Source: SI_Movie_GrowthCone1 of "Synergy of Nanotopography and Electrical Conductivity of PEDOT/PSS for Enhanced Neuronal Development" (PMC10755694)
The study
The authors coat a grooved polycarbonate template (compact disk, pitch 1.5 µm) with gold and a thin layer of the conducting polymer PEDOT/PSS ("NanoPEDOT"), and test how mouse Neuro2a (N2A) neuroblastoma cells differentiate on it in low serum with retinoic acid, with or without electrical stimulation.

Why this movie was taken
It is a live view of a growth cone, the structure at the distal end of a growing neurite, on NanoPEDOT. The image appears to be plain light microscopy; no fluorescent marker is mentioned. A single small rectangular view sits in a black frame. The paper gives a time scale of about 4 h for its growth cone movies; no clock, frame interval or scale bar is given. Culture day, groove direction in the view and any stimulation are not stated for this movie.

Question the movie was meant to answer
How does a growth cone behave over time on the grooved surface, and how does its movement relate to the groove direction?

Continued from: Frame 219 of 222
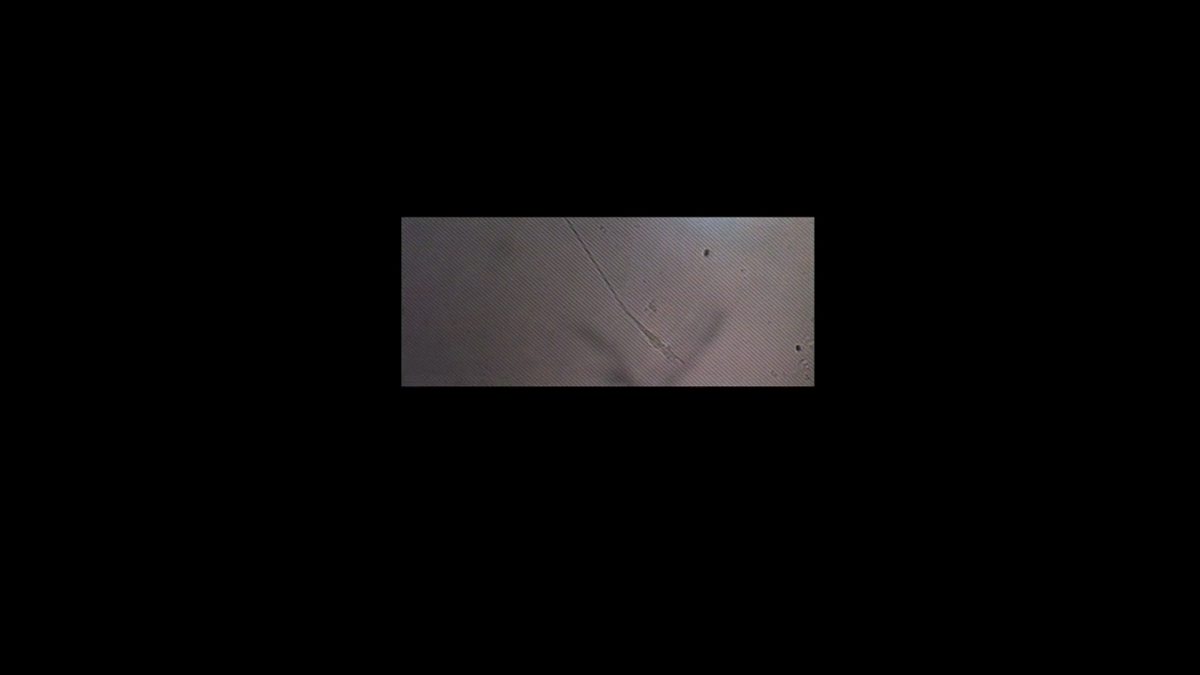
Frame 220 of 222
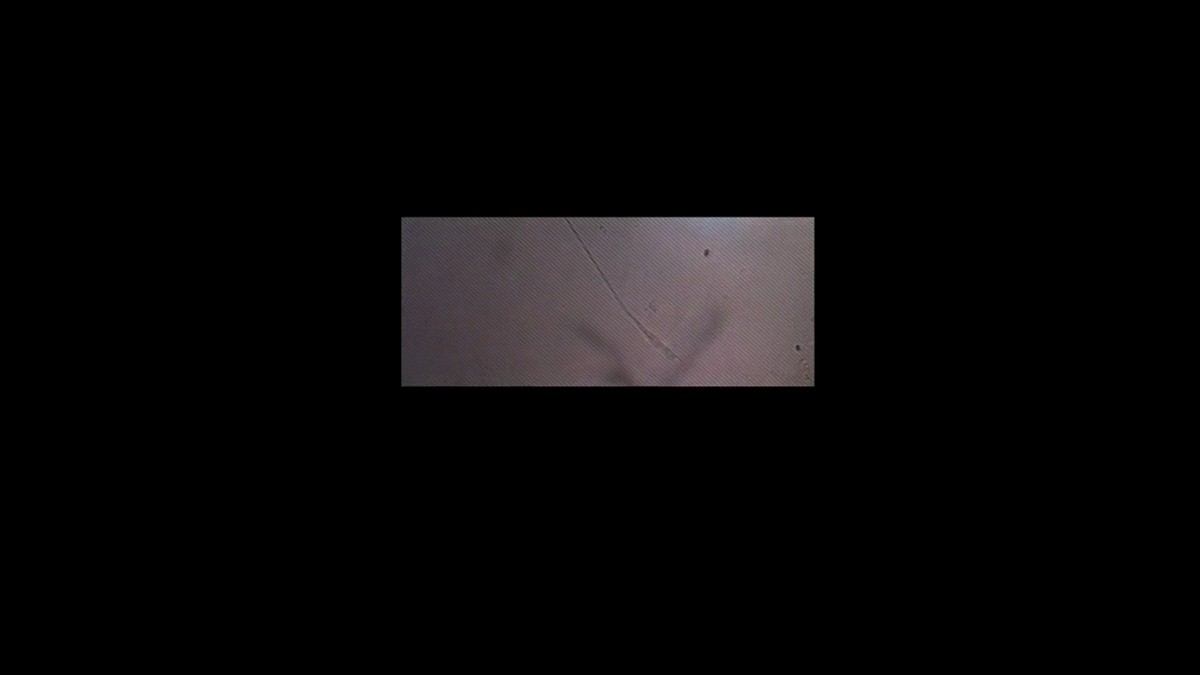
The growth cone loses the bulges on its front, so material between swelling and tip now forms a narrower, smoother taper with a small, pale clump toward the end. The front narrows by roughly a third, while the swelling behind it keeps its width and its place. A short, fine process still projects ahead of the clump, roughly along the grooves, though it is much fainter and its visible end falls slightly short of its last reach relative to the fixed specks. Probably the flank protrusions lost their grip and folded in, leaving the better-aligned leading process.

The shaft and surface specks have also lost contrast, so defocus could hide the finest protrusions and some of the front's width, and retraction cannot be claimed. Loose particles have left or faded in the same step, so the speed is unknown. The ragged, joined form in my last note may therefore have been another passing phase, while the shaft keeps its course.

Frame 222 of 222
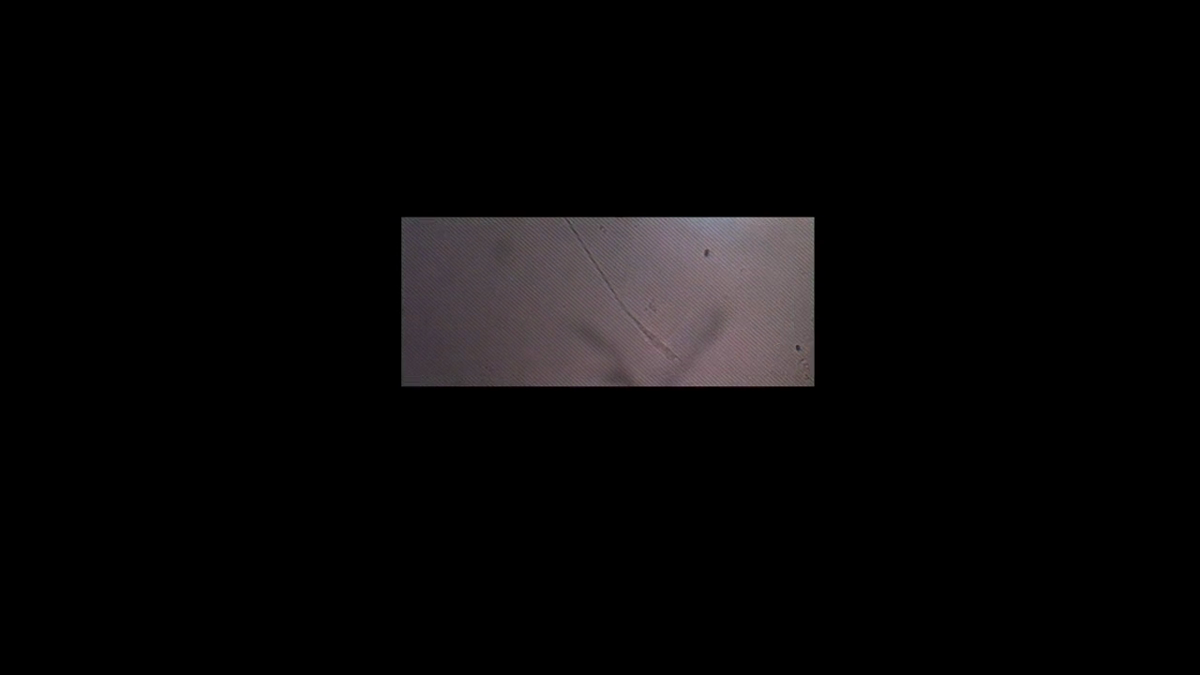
The growth cone does not visibly change over these last frames, and it could not be expected to, because they repeat a single exposure. It remains a taper continuous with the shaft, with its small pale clump near the end and a short, fine process just ahead, roughly along the grooves. Small differences in texture and brightness are flicker, so this stillness says nothing about how fast actin is turning over.

The movie therefore ends with a cone that has repeatedly reshaped itself but made little net advance: against the fixed specks, its visible end lies within about 2 µm of where it began, as far as the soft final focus allows. Its tip often realigned with the grooves, yet arms across the ridges kept forming and disappearing, which suggests that the topography biases this cone without confining it. Probably actin assembly was balanced by rearward flow and short-lived adhesions, while a steady anchorage kept the neurite from retracting.

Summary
A Neuro2a growth cone usually advances when actin-driven protrusions grip the substrate well enough to resist rearward flow and let microtubules follow. Here the cone kept probing but made little net advance: it ended within about 2 µm of its starting reach, taking the 1.5 µm groove pitch as the scale. The movie has no clock; the paper's roughly 4 h applies to its growth cone movies generally. Each exposure is held for three frames, so there are 74 separate moments, and I give frames.

In frames 1–19 a kink and lateral projection appeared on the shaft and then went. In frames 22–64 the leading process forked, hooked across the ridges, briefly ran about 6 µm along a groove (37–39) and put out side arms, none of which lasted. By frame 86 it had streamlined along the grooves. From about 91 its tip worked as a small cone, cycling between forks, knobs and hooks, until by 191 its last knob had been carried back to the swelling. By 219 swelling and tip had joined into one ragged cone. At 220 its front lost its bulges, while the swelling kept its width in a softer image. Assembly, rearward flow and brief adhesions were probably in near balance.

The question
Partly answered. The cone probes, folds and probes again without sustained movement, and the grooves seem to bias it without confining it. The shaft crosses the grooves at about 15°, but the last 35 µm or so lies roughly within 5–10° of them throughout. Arms kept forming across the ridges (34, 62, 64, 153, 154, 163) and going. This resembles another mouse neuroblastoma line on finer ridges, where off-line filopodia are short-lived (PMC3012734), although the probe that turned along a groove at 37 did not last either. Small gains in reach, as at 34 and 153, did not build into advance. Tension along the oblique shaft would not by itself aim the tip along the grooves, because the neurite keeps a bend between the two directions. Still, the movie cannot show that the grooves cause the alignment: it follows one neurite and has no flat control. The paper's other two growth cone movies are on grooves too, and many neurites there cross them. Missing timing rules out speeds.

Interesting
1. The tip returns material to the swelling. A dark knob moved back about 4 µm at 97–109, and another about 8 µm at 169–190, joining the swelling while the tip kept most of its reach. This could be folded membrane and cytoplasm riding rearward flow. Confidence is moderate for the movement, low for what moved. Test with a membrane dye, a cytoplasmic volume marker and an actin label.

2. Refractile bodies moved both ways along the neurite. They drifted toward the shaft from about 22 to 94, then the remaining one moved tipward by 121, slightly back by 145 and tipward again by 178, before becoming indistinct. They could be large endocytic vesicles, blebs or adherent debris. Confidence is moderate that they were attached, low on identity. Test with fluorescent dextran uptake and a membrane dye.

3. The neurite's bend, about 13 µm behind the swelling, persisted while the shaft straightened early (7–19) and slipped sideways by about half a groove late (163–191). A taut shaft can keep a bend only if something holds it there, so an adhesion probably lies near the bend. Confidence is moderate. Test by laser-cutting the shaft to measure recoil, inhibiting myosin II, and imaging paxillin to locate adhesions.

